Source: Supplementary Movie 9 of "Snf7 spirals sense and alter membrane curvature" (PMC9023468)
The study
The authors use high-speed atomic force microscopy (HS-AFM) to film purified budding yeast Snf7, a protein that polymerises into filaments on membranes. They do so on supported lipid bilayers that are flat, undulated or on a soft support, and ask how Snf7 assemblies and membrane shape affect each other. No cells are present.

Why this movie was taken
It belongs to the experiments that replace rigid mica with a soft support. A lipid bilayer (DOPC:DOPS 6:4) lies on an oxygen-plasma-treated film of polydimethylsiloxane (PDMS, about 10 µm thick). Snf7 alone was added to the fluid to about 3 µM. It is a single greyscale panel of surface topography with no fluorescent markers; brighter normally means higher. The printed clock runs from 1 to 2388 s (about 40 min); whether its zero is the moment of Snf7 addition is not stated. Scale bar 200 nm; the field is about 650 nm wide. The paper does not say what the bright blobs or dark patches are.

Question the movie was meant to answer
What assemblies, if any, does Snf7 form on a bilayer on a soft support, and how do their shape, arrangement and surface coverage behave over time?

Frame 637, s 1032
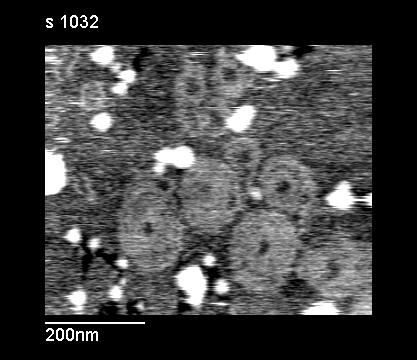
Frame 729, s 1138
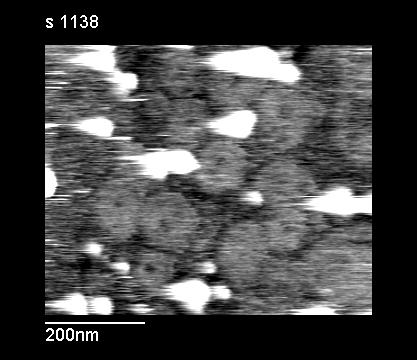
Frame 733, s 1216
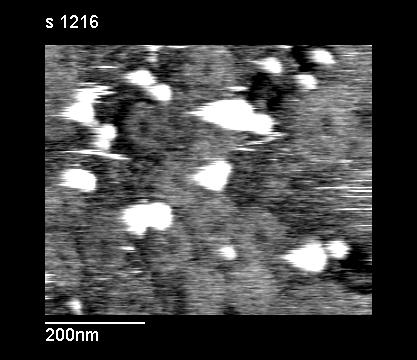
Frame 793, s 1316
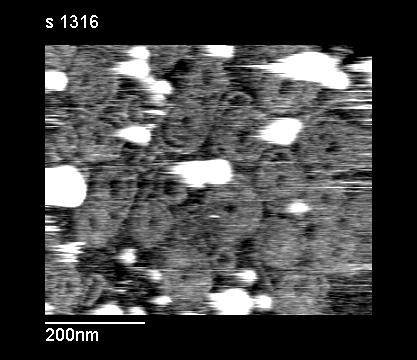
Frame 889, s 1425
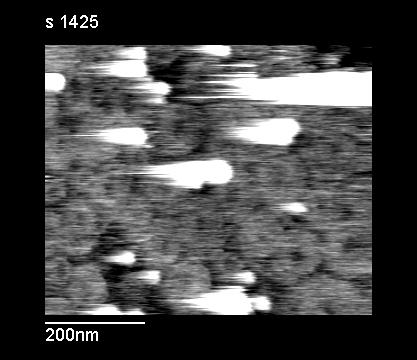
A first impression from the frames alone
An outer turn lifts off a large spiral and is followed by a tethered second spiral. Seen, from the notes: an open loop leaves the rim at 1035-1038 s, a small ring touches that rim at 1044 s, and a pitted disc of about 65 then 85 nm follows, with a strand still joining it at 1092-1101 s. Inference: peripheral filament can be released and recurl into a daughter spiral without Vps4 or ATP, so an assembly could multiply by division as well as by new nucleation. A free ring that arrived and attached would look similar.

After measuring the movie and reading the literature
One protein spiral seems to become a pair
In one event, a large flat spiral of the protein Snf7 shows a loop off its edge and about a minute later a second spiral lies beside it joined by a strand, which fits the spiral-pair formation that the source paper already describes and whose two key moments it appears to print.

Three tests that could prove filament transfer failed or were undecided: area conservation (a control disc varied as much as the parent), continuous tracking of the second disc (blurred frames), and tracking of a nearby free ring. What follows rests on one event in one movie.

Snf7 filaments wind into flat spirals on membrane. The first reader saw a large spiral release a loop and then lie beside a second, tethered spiral, and proposed that spirals multiply by division without Vps4 or ATP.

The key frames are real. At 1035 s an open loop arches over the left disc and encloses a dark pit; its ridge exceeds the 99th percentile of 400 displaced curves. A small ring sits at the left rim at 1041-1047 s, a pitted disc at 1053 s and a separate disc at 1065-1068 s. A bright strand runs outside the second disc toward the parent at 1095 and 1101 s, 2 of the 4 late frames tested; it is not significant at 1092 s or 1077 s. Paths were picked by eye, so these statistics are generous.

The parent's fitted area falls from 18,840 +/- 3,051 to 14,381 +/- 1,244 nm2, while the second disc averages about 8,300 nm2 without steady growth. The parent could therefore pay for about half, and the control disc's variation means even that is not established. Free Snf7 may supply the rest. A free ring lies to the left at 1035 s; a small ring is there at 1101 s beside the finished pair, but I cannot show it is the same ring.

The best reading, about 70% likely, is spiral-to-doublet remodelling: outer filament loosens and recurls into a sister that stays joined. Loop, discs and strand are seen; that they are one filament, and why it moves, is inferred. Division is not shown, because a strand is still present at 1101 s and no break was seen.

The source paper already reports this. On mica, single spirals remodel into smaller doublets, the nascent spiral feeding off the old one, explained by the cost of undercurved outer turns; Movie 7 shows such pairs. For this PDMS movie the text says the slow case displayed the doublet stage, and Fig. 6c prints, at 2550 and 2610 s, panels that match by eye the loop frame and the strand frame. The paper also describes doublets splitting by breaks in the linker, so multiplication is implied there. What remains is one more instance on a soft support, with noisy areas and an unknown end. Interest is low.

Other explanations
1. A free ring arrived and attached (about 0.15). For: a faint ring lies to the left at (80,200) at frame 640, just before the second disc appears. Against: a small ring is at the left near (75,190) at frame 706 beside the finished pair, though I cannot show that it is the same ring; the loop and pit are already at the parent rim at 637-640. Not excluded.
2. The second disc is new nucleation, or the parent's free outer end grew from solution, with little transfer (about 0.09). For: combined area rises from about 18,800 to about 22,700 nm2 and free Snf7 is present. Against: the loop precedes the disc. Growth from solution may also contribute to the main reading.
3. The parent was already half of a doublet, or partners were swapped (about 0.05). Neighbouring discs touch it before the event and blurred frames hide parts of it.
4. Pure scan artefact (about 0.01): loop and strand are curved, not along the scan line, and exceed the displaced-curve null. Help from the tip cannot be judged from one movie.

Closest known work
PMC9023468 (source, opened): same protein, same kind of event, same explanation by filament bending energy and no Vps4 needed. Different: the time course is analysed on mica (about 300 nM Snf7, Movie 7); for PDMS only stills and the phrase 'doublet stage' are given. Left as new: one time course of one event on PDMS, nothing in kind. PMC11919738 (Vipp1 spirals, opened): no match for daughter, secondary nucleation or peeling. PMC4592477 and PMC5493987 (ids guessed for earlier Snf7 papers) could not be opened, so no claim is made about them. PMC7260168, PMC4720517 and PMC10538557 seen only as search hits.

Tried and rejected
Free five-parameter ellipse fit to the parent: tilts onto neighbours or the loop (frames 646, 667, 682); replaced by an axis-aligned fit with a neighbour as control, and the control varied as much as the parent. Box intensity to follow the free ring at left: values scatter from -27 to 52 without a trend. Strand at frames 682 and 697: not significant. Following the pair after frame 712: contrast is lost and a 78 s gap with a field shift follows, so its later fate is unknown.

